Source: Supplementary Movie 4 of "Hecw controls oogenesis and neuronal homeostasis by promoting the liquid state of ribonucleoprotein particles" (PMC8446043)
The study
The authors study Hecw, a Drosophila ubiquitin ligase, in the ovary and in neurons, and compare ribonucleoprotein (RNP) granules in wild-type flies and flies lacking Hecw.

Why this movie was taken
It is one of two wild-type examples of fluorescence loss in photobleaching (FLIP); two others show the mutant. An egg chamber from a 3-day-old female carrying Me31B::GFP, a marker of RNP granules that is also present in the cytoplasm, was imaged live outside the body on a spinning-disk confocal (60x objective). The single channel is shown in red, although the tag is GFP. According to the methods, five images were taken first, then a 4 x 4 µm square was bleached with the 488 nm laser every 5 s, 100 times, with an image every 2.5 s for about 8 min. The square's position is not marked in the frames seen. No clock or scale bar is visible. One panel.

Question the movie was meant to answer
How does Me31B::GFP fluorescence behave over time in the bleached area, in granules outside it and in the nearby cytoplasm?

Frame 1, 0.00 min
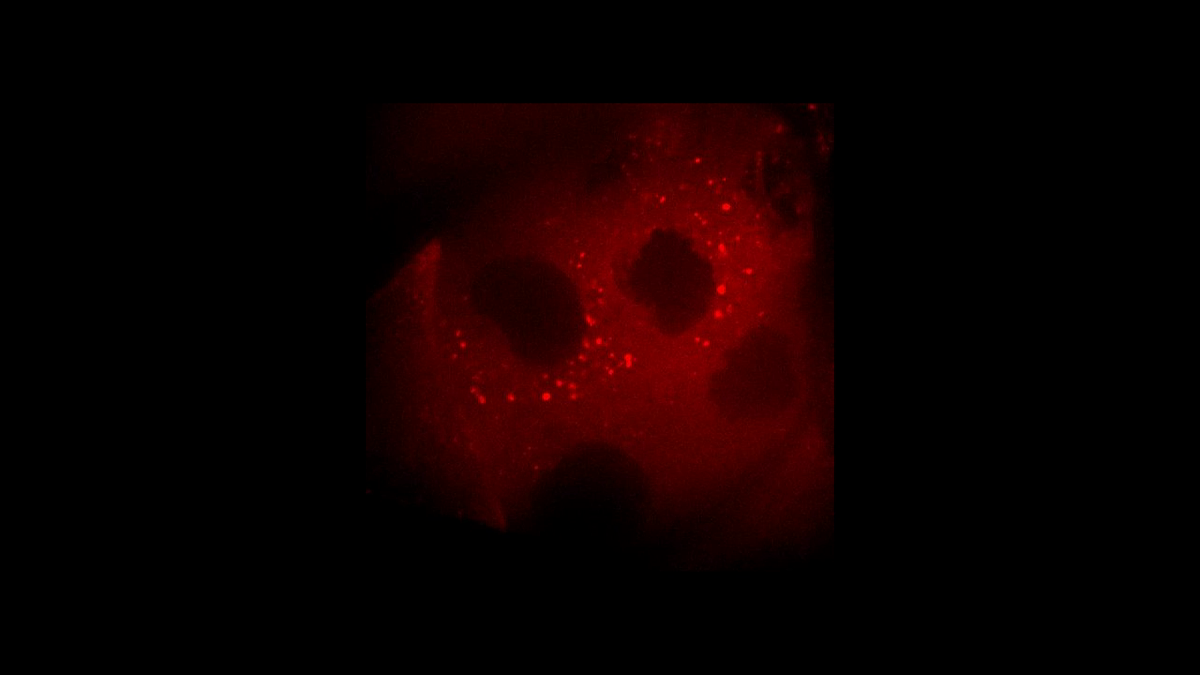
These are probably the nurse cells of an egg chamber, germline sisters that make RNA and protein and, as known from other work, pass them through ring canals to the oocyte. Their large nuclei, four of them in or partly in this plane, exclude Me31B::GFP and appear as dark bodies within the labelled cytoplasm. Me31B is a DEAD-box RNA helicase of the DDX6 family that helps keep maternal mRNAs translationally repressed, and it condenses with RNA and partner proteins into RNP granules. Here it occupies two pools: a diffuse cytoplasmic one, and bright granules of varied size gathered around two of the nuclei, a few touching as if clustered or about to fuse, although one frame cannot tell which.

FLIP asks whether these pools exchange. Repeated bleaching of one small square drains every molecule that wanders through it, so diffuse cytoplasm connected to it should dim. Distant granules will dim too if their Me31B readily leaves and is replaced by bleached molecules, and will stay bright if it is held tightly. Loss from imaging itself would also dim them.

The system now looks unperturbed: granules stand out over continuous cytoplasm with no bleached patch, consistent with a pre-bleach image. The cytoplasm's uneven brightness probably reflects depth and focus as well as concentration.

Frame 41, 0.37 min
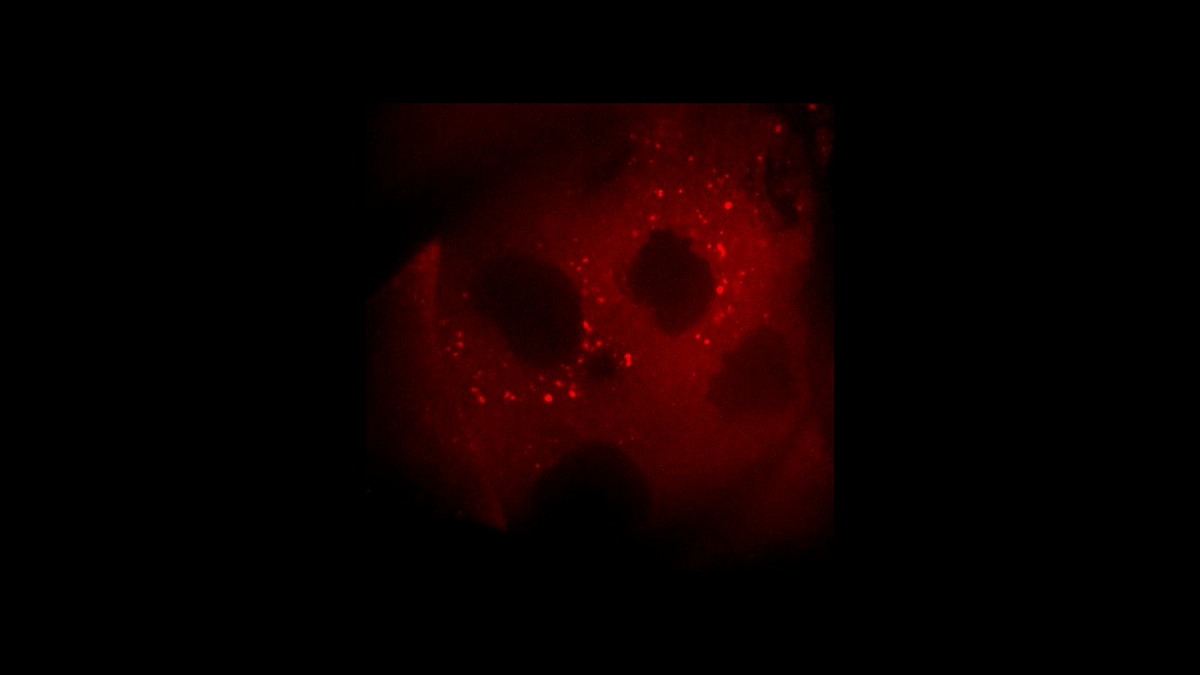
Bleaching has begun to drain Me31B::GFP from a small region of cytoplasm beside one nurse-cell nucleus. The first pulse, at 0.20 min, takes away about half of the local signal at once, and the small granules lying there disappear with it, so both pools were probably bleached directly. In the image 2.5 s later the spot has regained roughly a tenth of what it lost, and the next pulse more than cancels this, so by 0.37 min only about 40% remains. Some diffuse Me31B therefore enters between pulses, but slowly: free GFP would be expected to cross a few micrometres in about a second, so much of this pool is probably bound, perhaps in mRNA complexes.

The touching pair just outside stays bright and unfused, and cytoplasm farther away has dimmed by only a few per cent; it is too early to judge granule exchange. The neighbouring nucleus has already lost about a fifth of its weak signal, either because drained cytoplasm above and below it contributes less light or because a small nuclear pool also exchanges. Other granules shift and regroup while the nuclei stay put, most clearly around the second nucleus, which suggests cytoplasmic flow or motor transport. Some probably also pass in and out of the optical plane.

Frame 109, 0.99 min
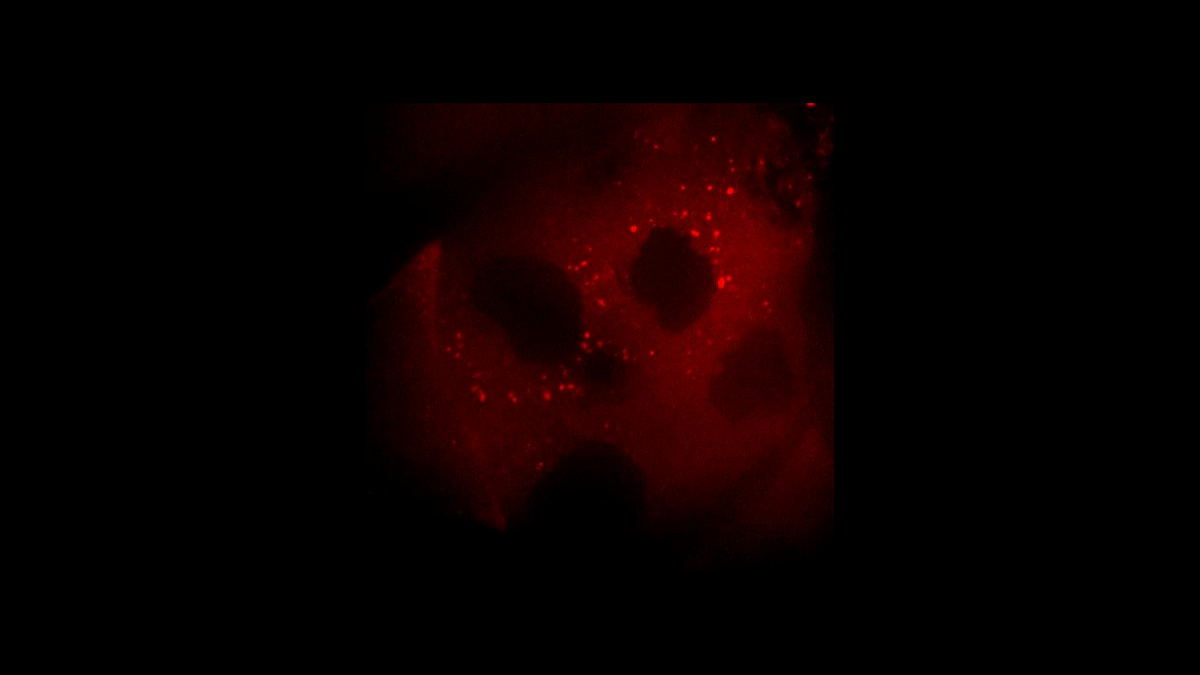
The diffuse Me31B::GFP pool is now losing signal beyond the bleached patch, as expected if fluorescent molecules wander into the square and bleached ones wander out. The dark spot has gained a broader, dimmer halo, while cytoplasm around the second nucleus stays much brighter, so mixing across the cytoplasm takes longer than this interval. The first nucleus has lost nearly half of its weak signal, and most on the side facing the patch, whereas the second has lost about a quarter. The drain thus probably extends through cytoplasm above or below the first nucleus, although exchange of a small nuclear pool would look similar.

The touching pair beside the patch holds nearly all its brightness until 0.55 min, then loses about two thirds of its contrast over the next 15 s and stays faint at 0.99 min. Me31B exchange could contribute, but a sudden fall after a steady start fits partial direct bleaching or drift out of focus better. Granules between the patch and the first nucleus, also close by, remain distinct though somewhat dimmer, so many probably keep much of their Me31B for tens of seconds.

On the flank of the second nucleus, two neighbouring granules draw together from about 0.58 min and end as one larger spot with a small companion. This may be fusion, although overlap in depth would look the same.

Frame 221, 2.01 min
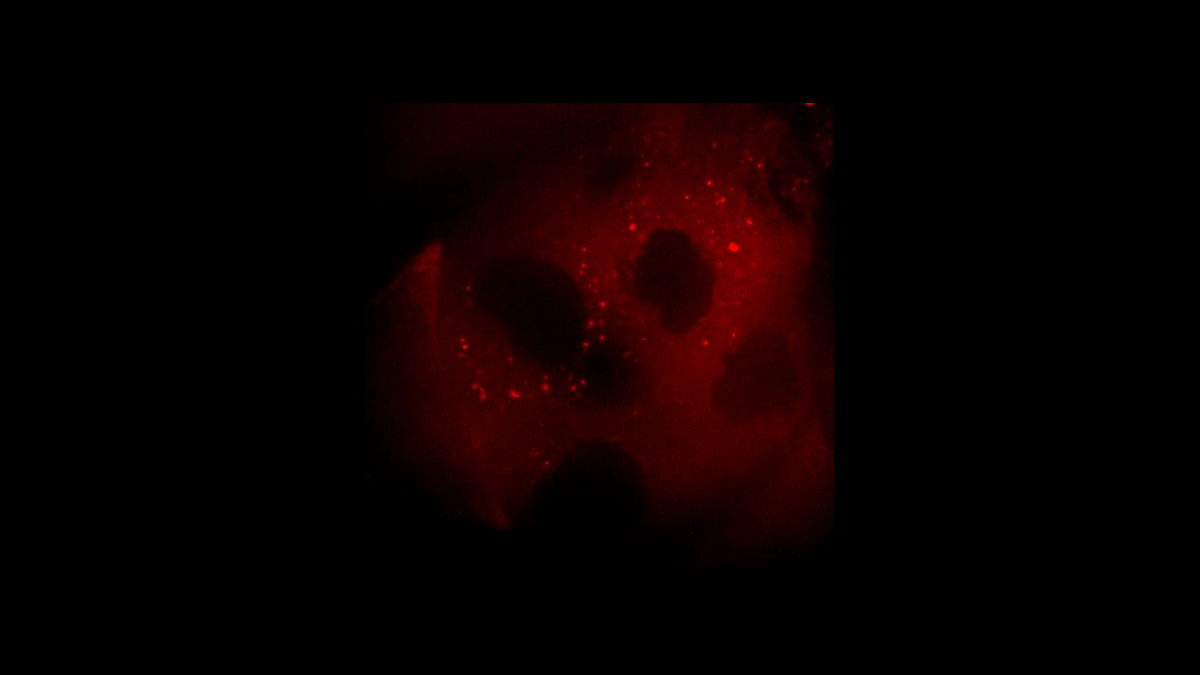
Mobile Me31B::GFP keeps leaking out of the cytoplasm around the bleach site: the region below half its starting signal is almost three times larger than a minute ago, reaching further from the first nucleus into the cytoplasm between the nuclei, while cytoplasm on the far side of the second nucleus stays bright. A gradient separates them, so diffuse Me31B spreads over minutes at this scale. The gradient is becoming steeper at its outer margin, which is not what unhindered diffusion would give, so an obstacle to exchange may lie there.

Granules along the first nucleus, only micrometres from the patch, still stand out: together they have lost about a fifth of their signal, while the cytoplasm beside them has lost roughly half. This suggests that they release Me31B slowly, though arriving unbleached granules could contribute.

The large granule on the second nucleus's flank absorbs or hides its companion by 1.16 min, then travels along the nucleus as one compact bright body for nearly a minute, which makes fusion more likely. Another granule near that nucleus fades by about 1.50 min and a bright one is back in its place at 2.01 min, so movement through focus, rather than bleaching, probably explains some losses.

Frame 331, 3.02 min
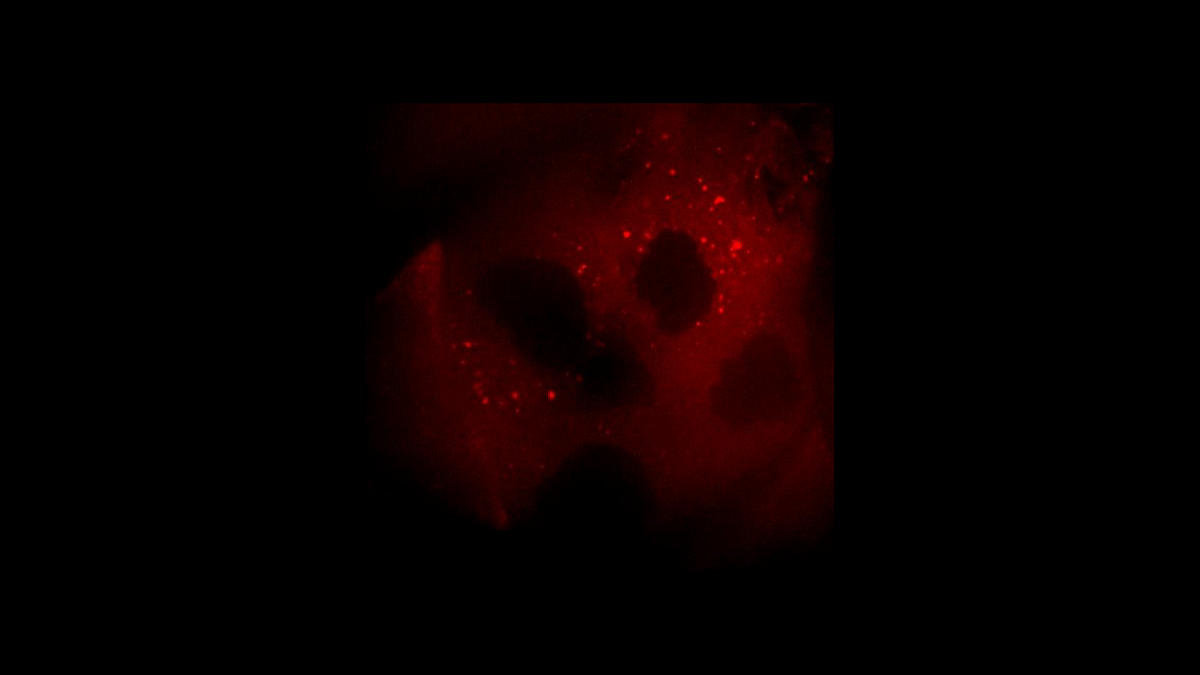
Granules between the patch and the first nucleus drop out of view within about half a minute. Their combined Me31B::GFP signal is nearly steady until about 2.4 min, falls by some 70% by 2.8 min and is mostly gone by 3.02 min. Over the same seconds granules multiply along the second nucleus's flank, where the combined granule signal rises by about half. Loss on one side together with gain on the other probably means that the tissue moved slightly relative to the optical plane, so neither change directly reports Me31B exchange or new assembly. Slow exchange with the drained cytoplasm, or passage through the square, could still contribute to the loss. A bright granule under the same nucleus persists and shifts slightly toward the patch, and the chain on that nucleus's far flank keeps its signal, so the loss is local.

The cytoplasm around the second nucleus stays bright, and the dark zone's edge facing it has become steeper without moving outward. A nurse-cell boundary may be limiting exchange there, although no membrane is marked.

The large granule beside the second nucleus becomes lobed as neighbours join it, so contact does not lead to rapid rounding into one sphere.

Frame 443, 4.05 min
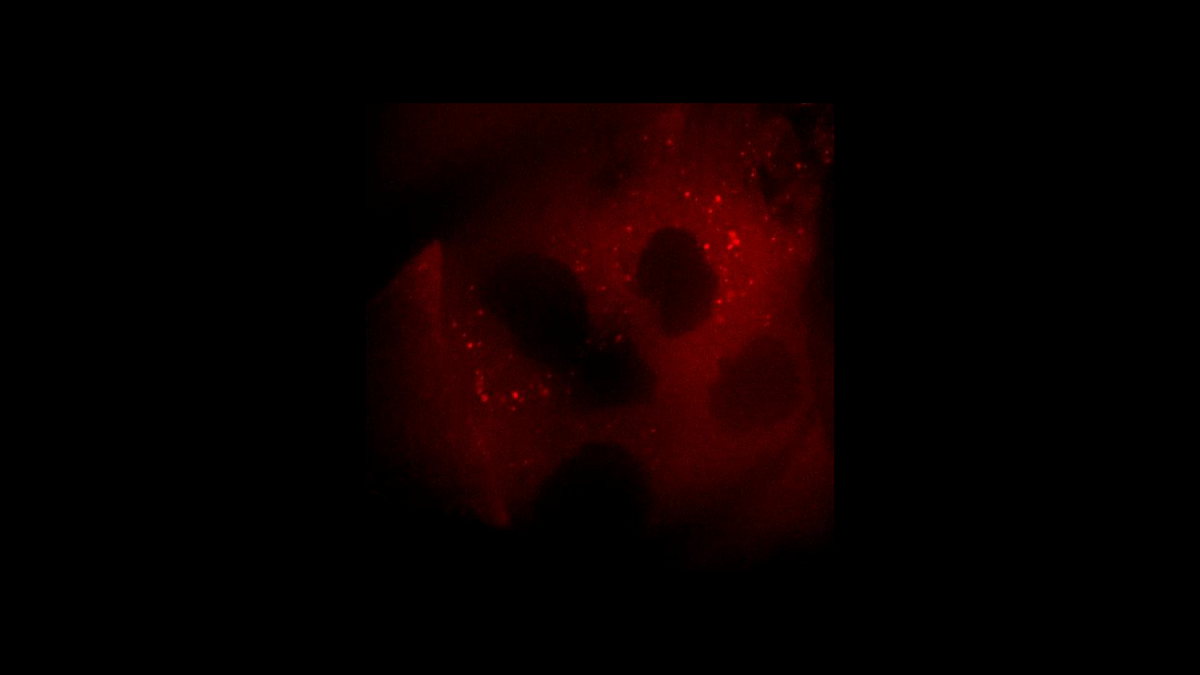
The large RNP body on the second nucleus's flank behaves as a loose cluster. It stretches into a dumbbell by 3.53 min, divides into a round part and a bar-shaped part that almost separate by 3.61 min, rejoins by 3.66 min, and by 4.05 min shows three distinct spots that still touch. Its units therefore seem to adhere without blending, so my earlier reading of fusion is weakened, although shifting depth could also reveal granules that never merged. In mature oocytes Me31B bodies are viscous and take about half an hour to relax into spheres [PMC8555633], so slow coalescence is a reasonable explanation here.

Nearer the bleach site, the bright granule under the first nucleus, which I used as a persistent example, is still bright at 3.19 min and gone in the next image, about 2.5 s later, while still well outside the bleached square. Exchange cannot be that fast, and direct bleaching is unlikely at that distance, so it probably left the plane. From about 3.8 min several small granules become visible at the drained zone's edge, one brighter than the rest by 4.05 min, carried in or risen into the plane with some Me31B still bound. Granules on the first nucleus's far flank also remain bright over dim cytoplasm, while the second nucleus's cytoplasm shows little further loss.

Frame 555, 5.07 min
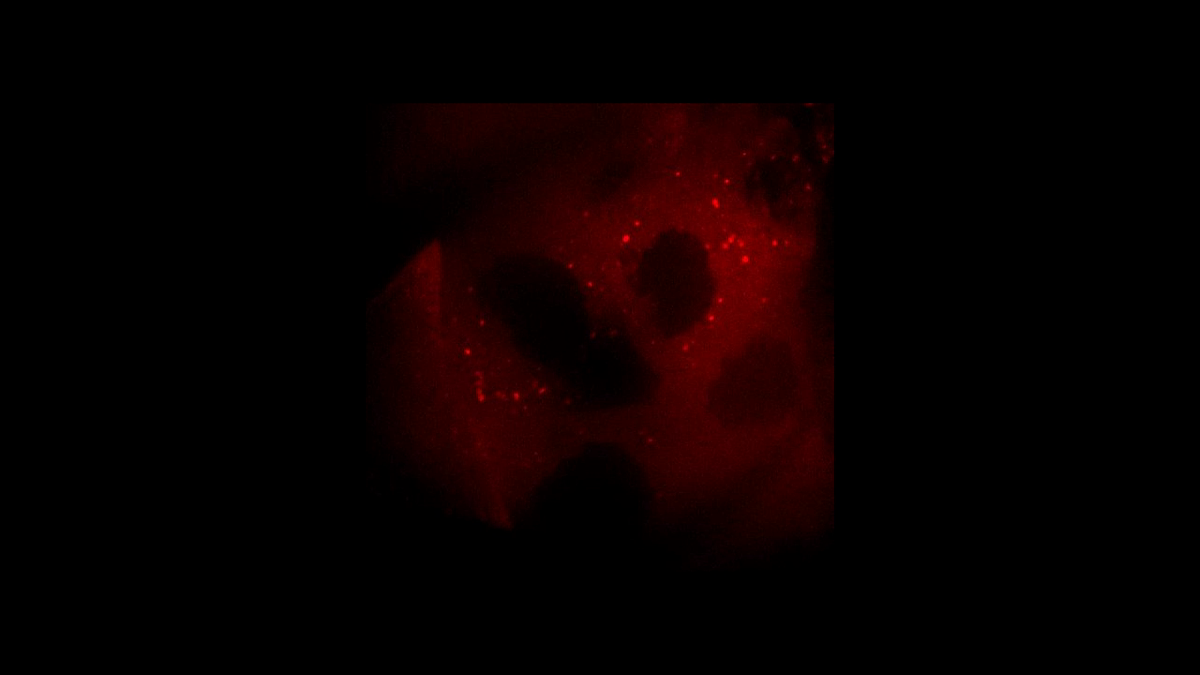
Granules away from the bleach site keep their Me31B::GFP. A chain on the first nucleus's far flank holds its arrangement and its combined brightness although the diffuse signal around it is by now more than a quarter below its starting level, so exchange there is probably slow. Bleaching experiments in oocytes likewise found little exchange between Me31B bodies and cytoplasm [PMC8555633]. Cytoplasm around the second nucleus dims only slightly, which could be slow leakage or imaging loss.

The granule at the drained zone's edge stays nearly in place and loses about a third of its contrast around 4.5 min, then fluctuates without a clear further decline and is still visible at 5.07 min over cytoplasm that keeps darkening. Partial exchange or a focus change could explain the step, but it evidently retains Me31B rather than draining with its surroundings.

Beside the second nucleus, the RNP cluster gathers again by 4.38 to 4.56 min, elongates at 4.73 min and breaks into smaller spots by 5.07 min, supporting reversible adhesion over lasting fusion. A granule lower on that flank brightens by 4.38 min, blurs at 4.73 min and then disappears, probably by leaving focus, so its loss should not be counted as exchange.

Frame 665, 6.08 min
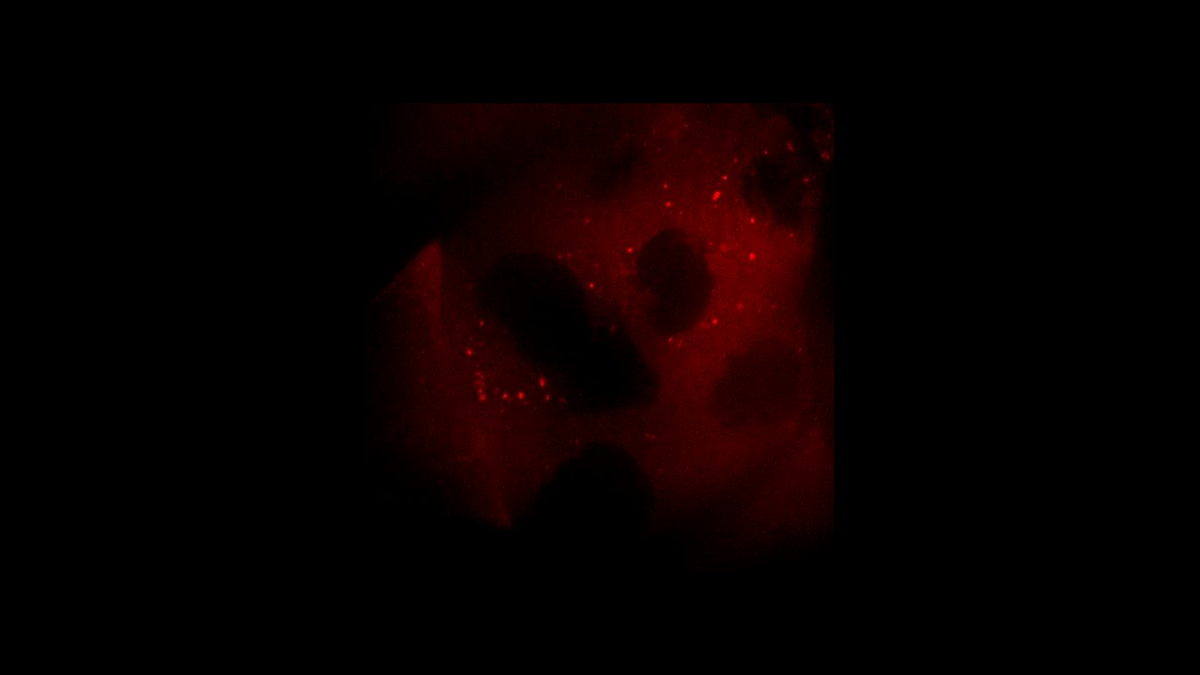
The drained zone beside the first nucleus has now lost nearly all its visible Me31B::GFP, so bleaching there still outpaces resupply. The nucleus has dimmed as well, to about a sixth of its starting signal, whereas the second nucleus keeps about half. The dark cytoplasm and dark nucleus therefore merge into one body with little between them, except for a few faint granules that remain at its border. The nuclear loss probably means that cytoplasm of the same cell above and below the plane has drained too, although a mobile nuclear pool of Me31B::GFP could also have been lost. The chain on that nucleus's far flank keeps its arrangement and brightness over dim cytoplasm. Its granules therefore probably hold much of their Me31B for minutes, although supply from less-bleached cytoplasm could help.

Beside the second nucleus, the RNP cluster compacts and stretches into a bar by 5.41 to 5.57 min, then fades within about ten seconds and is almost gone by 6.08 min. The surrounding cytoplasm stays bright, so this is probably movement out of focus or dispersal rather than exchange with bleached molecules.

On that nucleus's opposite flank, two granules draw into contact by 5.57 min, but only one small spot is left from 5.74 min. A merged granule should be brighter, so one more likely left the plane.

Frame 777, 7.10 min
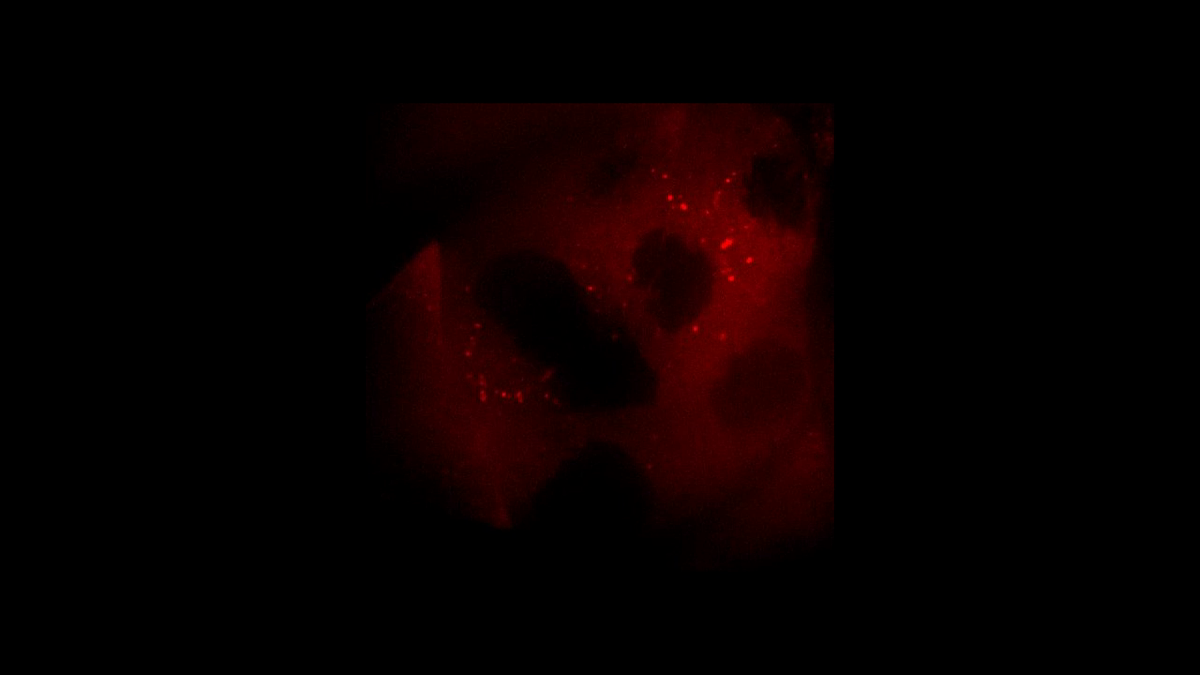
Granules in the second nurse cell's bright cytoplasm continue to be rearranged while retaining Me31B::GFP. Around 6.42 to 6.59 min several appear between its nucleus and the neighbouring one, including a bright two-lobed body. The cluster higher on that flank fades at the same time, so the body could be that cluster relocated or other granules entering the plane. Its lobes stay joined but do not round up through 7.10 min, which again fits adhesion with slow or no coalescence. The neighbouring nucleus becomes a sharply outlined dark body as the second nucleus's outline becomes more indented. Together these changes mean that the optical section has probably moved through the tissue here, which favours arrival over new assembly.

The drained zone stays dark without obvious further spread. A granule at its border facing the second nucleus dims only modestly over the minute, suggesting slow net loss of Me31B. The far-flank chain beside the first nucleus also persists, but its brightest member near the nucleus weakens by 6.59 min and is a faint streak by 7.10 min, probably through movement or defocus, although exchange may contribute.

